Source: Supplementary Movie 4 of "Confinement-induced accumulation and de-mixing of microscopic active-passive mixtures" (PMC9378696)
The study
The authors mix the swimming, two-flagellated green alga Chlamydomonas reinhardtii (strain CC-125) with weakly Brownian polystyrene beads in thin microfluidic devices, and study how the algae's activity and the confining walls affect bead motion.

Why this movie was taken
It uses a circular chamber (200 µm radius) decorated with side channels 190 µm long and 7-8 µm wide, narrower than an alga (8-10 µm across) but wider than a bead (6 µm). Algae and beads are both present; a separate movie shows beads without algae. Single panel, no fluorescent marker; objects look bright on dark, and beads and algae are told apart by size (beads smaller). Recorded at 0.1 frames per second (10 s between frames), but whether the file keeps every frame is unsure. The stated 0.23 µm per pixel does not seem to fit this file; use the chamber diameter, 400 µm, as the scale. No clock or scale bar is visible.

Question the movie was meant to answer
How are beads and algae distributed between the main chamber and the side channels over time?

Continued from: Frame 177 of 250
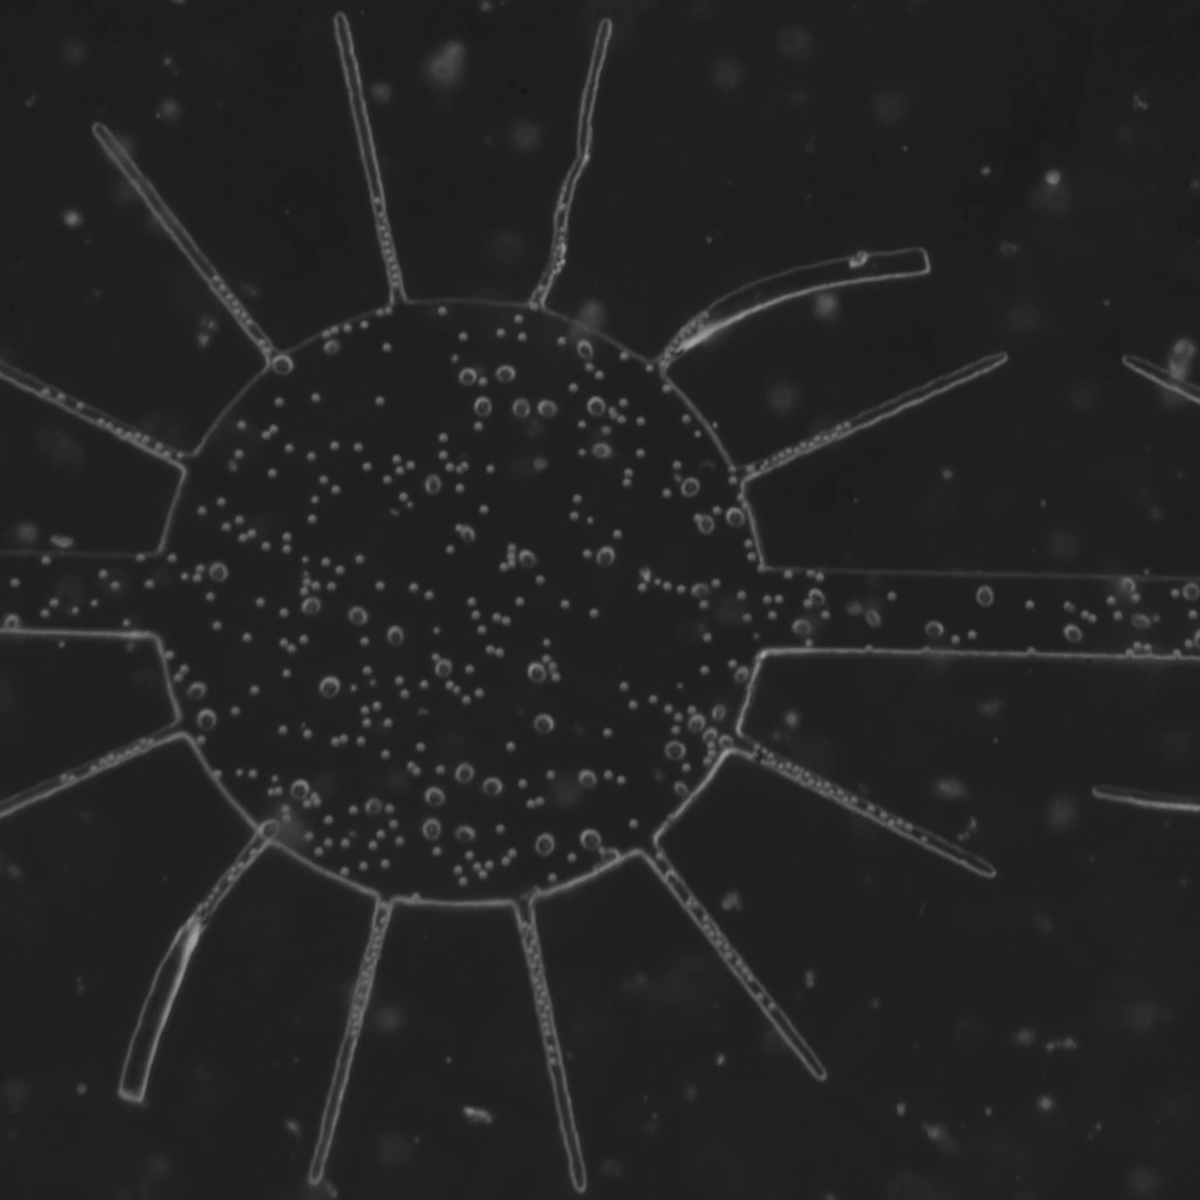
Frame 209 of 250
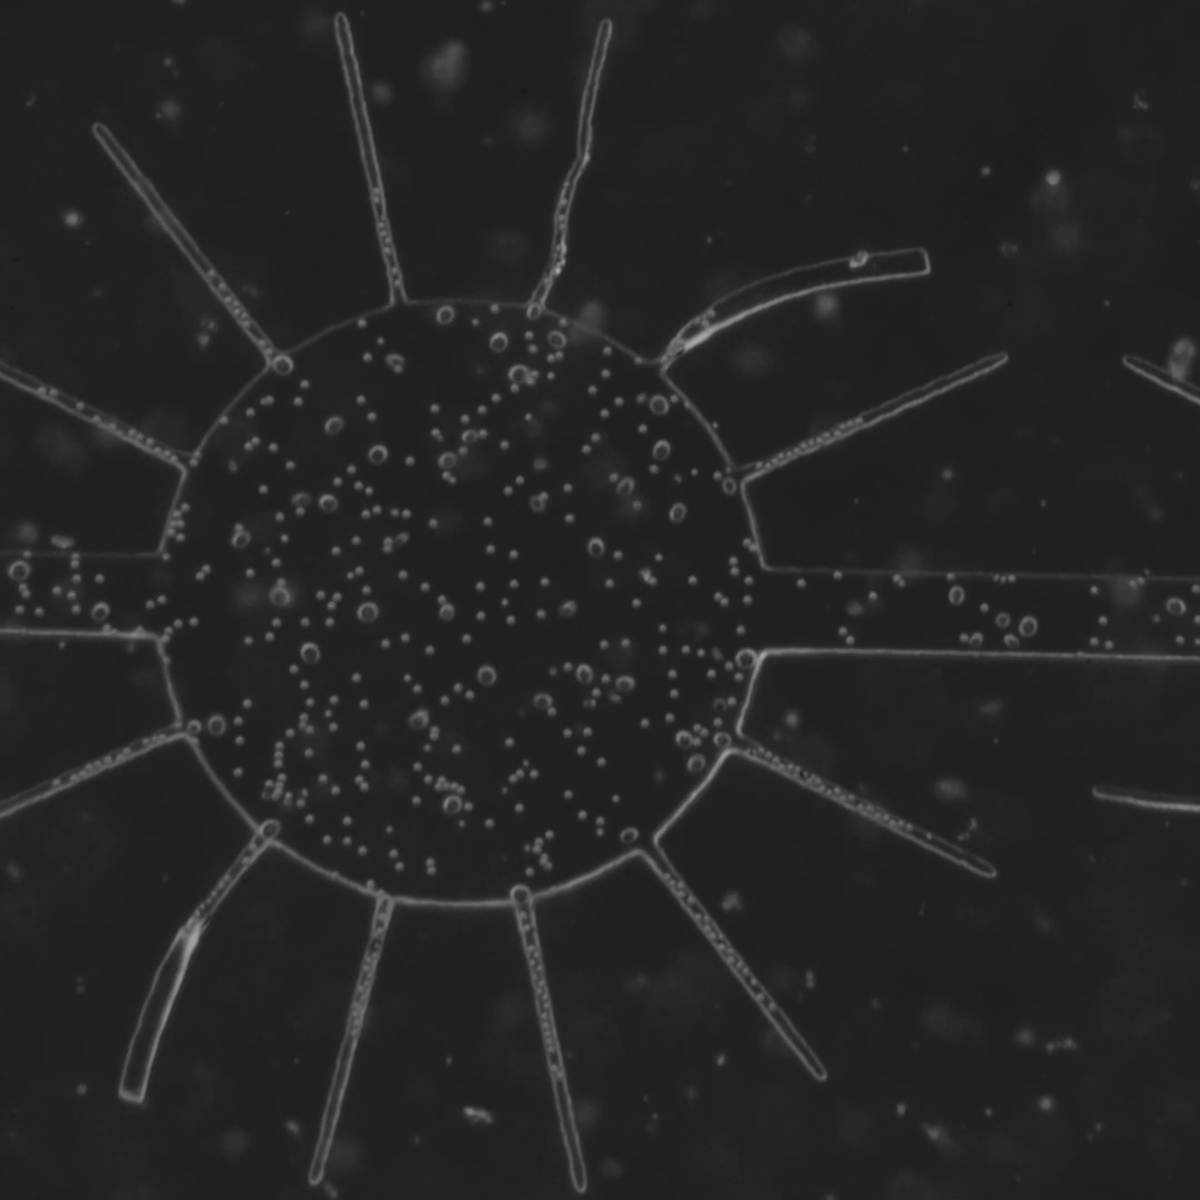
Loading is slowing, but plugs explain only part of it. The cell at the mouth of the upper left channel is there throughout, so it is probably lodged; the beads nearest it have stopped moving, yet the lead bead still drifts about 5 µm deeper. An alga also settles at the right-hand bottom mouth and stays. The lower left-of-centre channel, whose mouth is not held by any lasting plug, does not advance either: most of its beads sit motionless, probably jammed or stuck to the walls. In the lower right channel the body that had squeezed inside is gone as the interval begins, and beads have since filled the space near its mouth. Fronts above the right access channel and in the right-hand bottom channel sit only about 10 µm deeper, little more than diffusion could give. No file clearly empties.

A tight bead cluster repeatedly forms just ahead of the lodged lower left alga, then breaks up. About 12 beads lie within 50 µm of that mouth on average, roughly twice as many as at most other mouths. No comparable recurring cluster forms at the upper left plug, so wall curvature alone explains it poorly. That alga's flagella may point into the chamber and draw beads toward it, but they are not resolved.

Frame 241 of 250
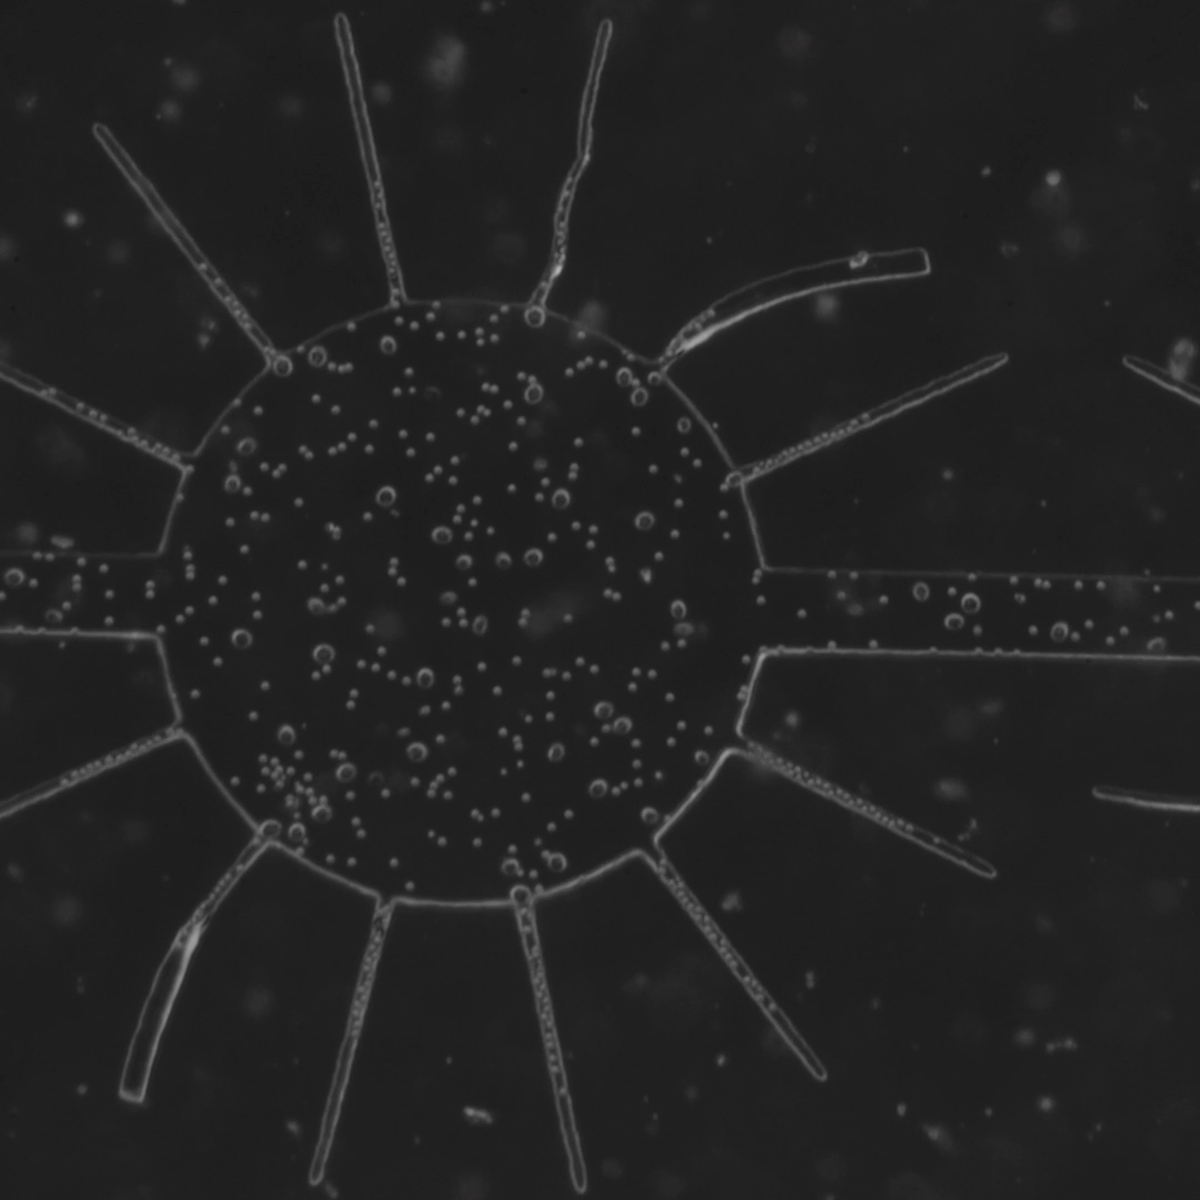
The lodged lower left alga is still holding back its channel while, probably, gathering beads in the chamber just ahead of it. The cluster is not a standing one: it tightens to two dozen beads, scatters to a third of that within a single 10 s step, and gathers again several times. Beads glued together would not do this, so continual replacement is more likely, with an anchored cell's flagella drawing beads in and passing swimmers knocking them away. The beads often gather a short distance beyond the cell body, consistent with a recirculating flow, though the flagella are not resolved.

The upper left and bottom plugs persist, and early in the interval a further alga settles at the upper mouth right of centre and stays. None holds a similar cluster. They may face inward or beat weakly, so plugging alone does not gather beads.

The files mostly hold. The right-hand bottom front moves about 10 µm deeper, mostly in one short spell and behind its plugged mouth, so no newcomer pushed it. Below the left access channel the lead bead instead slips several micrometres back toward its neighbours late in the interval, so inward motion is not guaranteed. Loading has become slow, but retention continues.

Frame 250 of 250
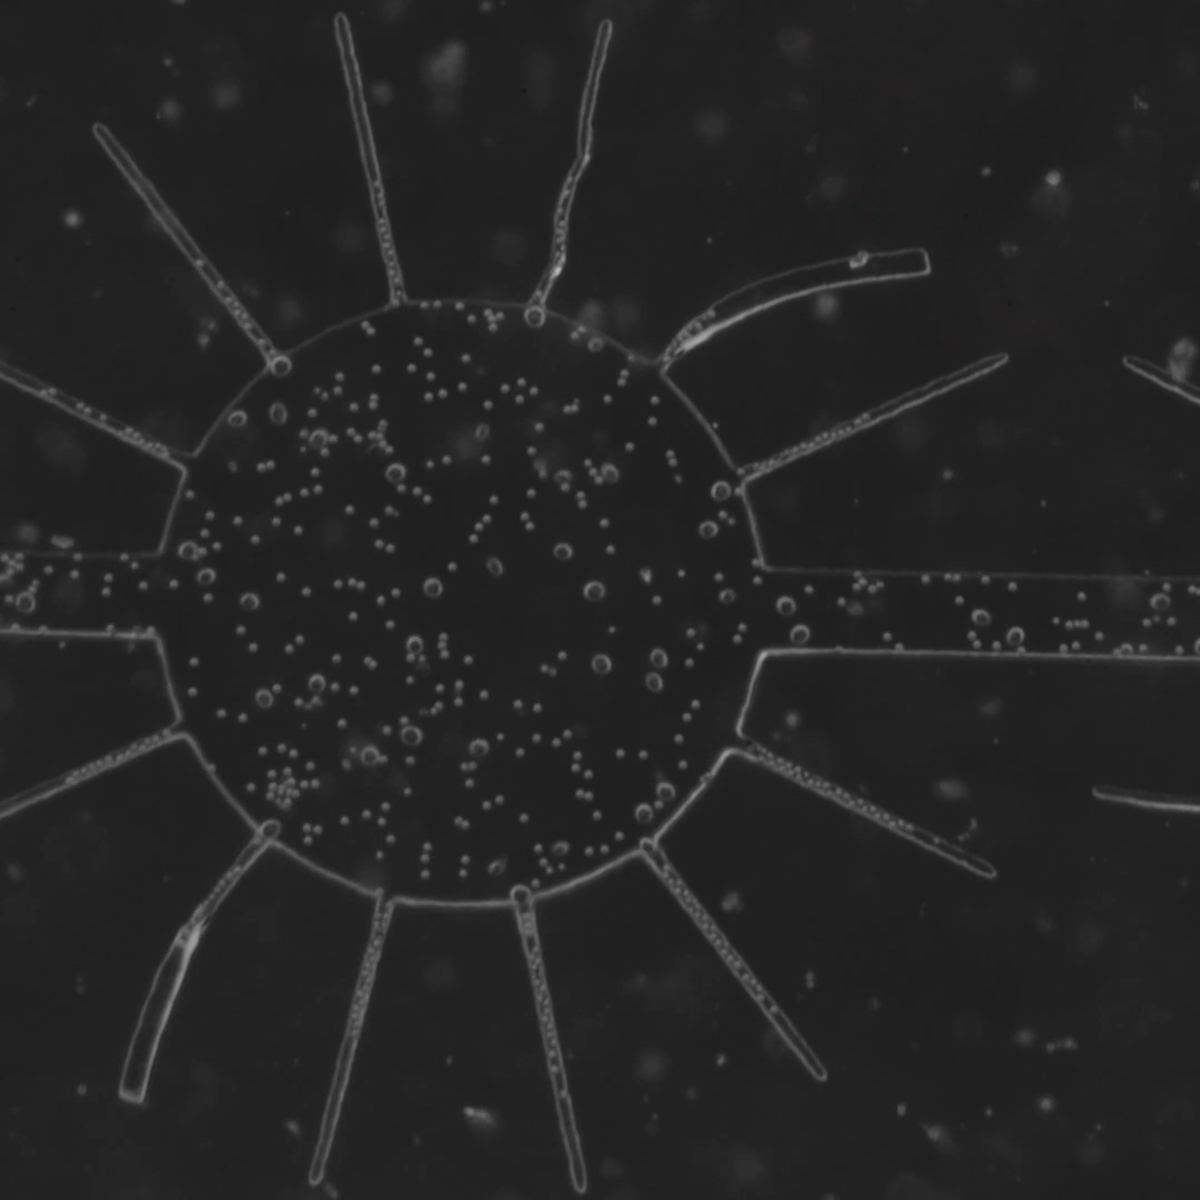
The algae have reached a late state in which they stir the open chamber quickly but barely change the channel files; no bead front clearly advances and no file empties. The lodged lower left cell gives the clearest event: over 90 s the bead cluster ahead of it scatters and gathers again more than once, ending as a tight group separated from the cell body. This supports active regathering over permanent sticking, probably by flows from an anchored cell whose flagella face the chamber, though the flagella are not resolved.

The upper left, bottom and upper right-of-centre plugs persist without gathering beads. Other swimmers only visit mouths.

Across the movie, beads accumulated in channels that algae rarely entered; the few algae that seem to have squeezed in stayed near the mouth and left again. Algal activity most likely loads the mouths, but lead beads with no neighbour touching them also crept inward, which direct pushing cannot explain. Many beads remain in the chamber, so separation is incomplete. Whether loading has truly stopped is uncertain: plugged mouths, jammed or stuck beads, crowded files or too short an interval could each explain the pause.

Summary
Swimming Chlamydomonas cells continually stir passive beads, while narrow side channels admit beads and largely, but not perfectly, exclude algae. Beads that enter leave the strongly stirred region and, confined nearly single file, escape slowly. Times assume every 10 s frame was kept; free lead beads jitter about 1.2 µm per frame, as expected for 10 s.

At frame 1 (0 min), most channels held few beads, though one file already reached about 70 µm. By frame 107 (18 min), files occupied channels all around the chamber, and by frame 177 (29 min) several reached about half their channel or more. Fronts advanced roughly 0.6 µm per 10 s per channel early and 0.1 late (to frame 250, about 41 min). Many advanced farther than free diffusion would typically carry them, but in small steps and sometimes with no neighbour in contact. Algae lodged at some mouths and blocked entry, most persistently at the lower left from about frame 69. Late in the movie many beads stopped jittering, probably jammed or stuck to the walls. The open chamber kept mixing throughout.

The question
Beads accumulated progressively in the side channels, while nearly all algae stayed in the chamber and wide access channels. Exclusion was leaky: elongated, alga-like bodies squeezed 20-40 µm into the right-hand bottom channel (frames 72-81) and a lower right channel (about frames 78-98 and 171-177), then left. Separation was incomplete: the chamber's bead count fell only by about a tenth, mostly in the first third, and the access channels allow exchange. In the study's movie without algae, beads reach the mouths of the channels in view but none goes more than about 5 µm in over some 85 min, which supports the algae as the cause of loading. That is a different device, so it does not exclude a weak flow here. Nor can this movie show whether the late slowing is a steady state.

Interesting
First, a bead cluster repeatedly gathered, scattered and re-formed ahead of the lodged lower left alga (frames 129 to 250), sometimes within 10 s. An anchored cell's flagella may draw beads in. I am confident of regathering, less so of flagella as cause. Fast imaging of the flagella with tracer particles, and paralysed-flagella mutants held at mouths, would test this.

Second, long-staying algae occupied more mouths late: lower left from about frame 69, upper left from 172, bottom from 188 and upper right-of-centre from 216. Cells may wedge while swimming inward, or adhere; Chlamydomonas flagellar adhesion is known to respond to blue light (PMC7759384). The stays are clear, the cause unknown. Compare red and blue light, and vary mouth width.

Third, lead beads moved inward with open channel behind them: above the left access channel by about 40 µm in frames 11-53, and below the right one by about 30 µm in frames 112-148. Direct pushing cannot explain this. Algal pumping at the mouth or a weak flow through permeable walls might. Fast imaging of small tracers in channels, with algae moving and then immobilised, would separate them.

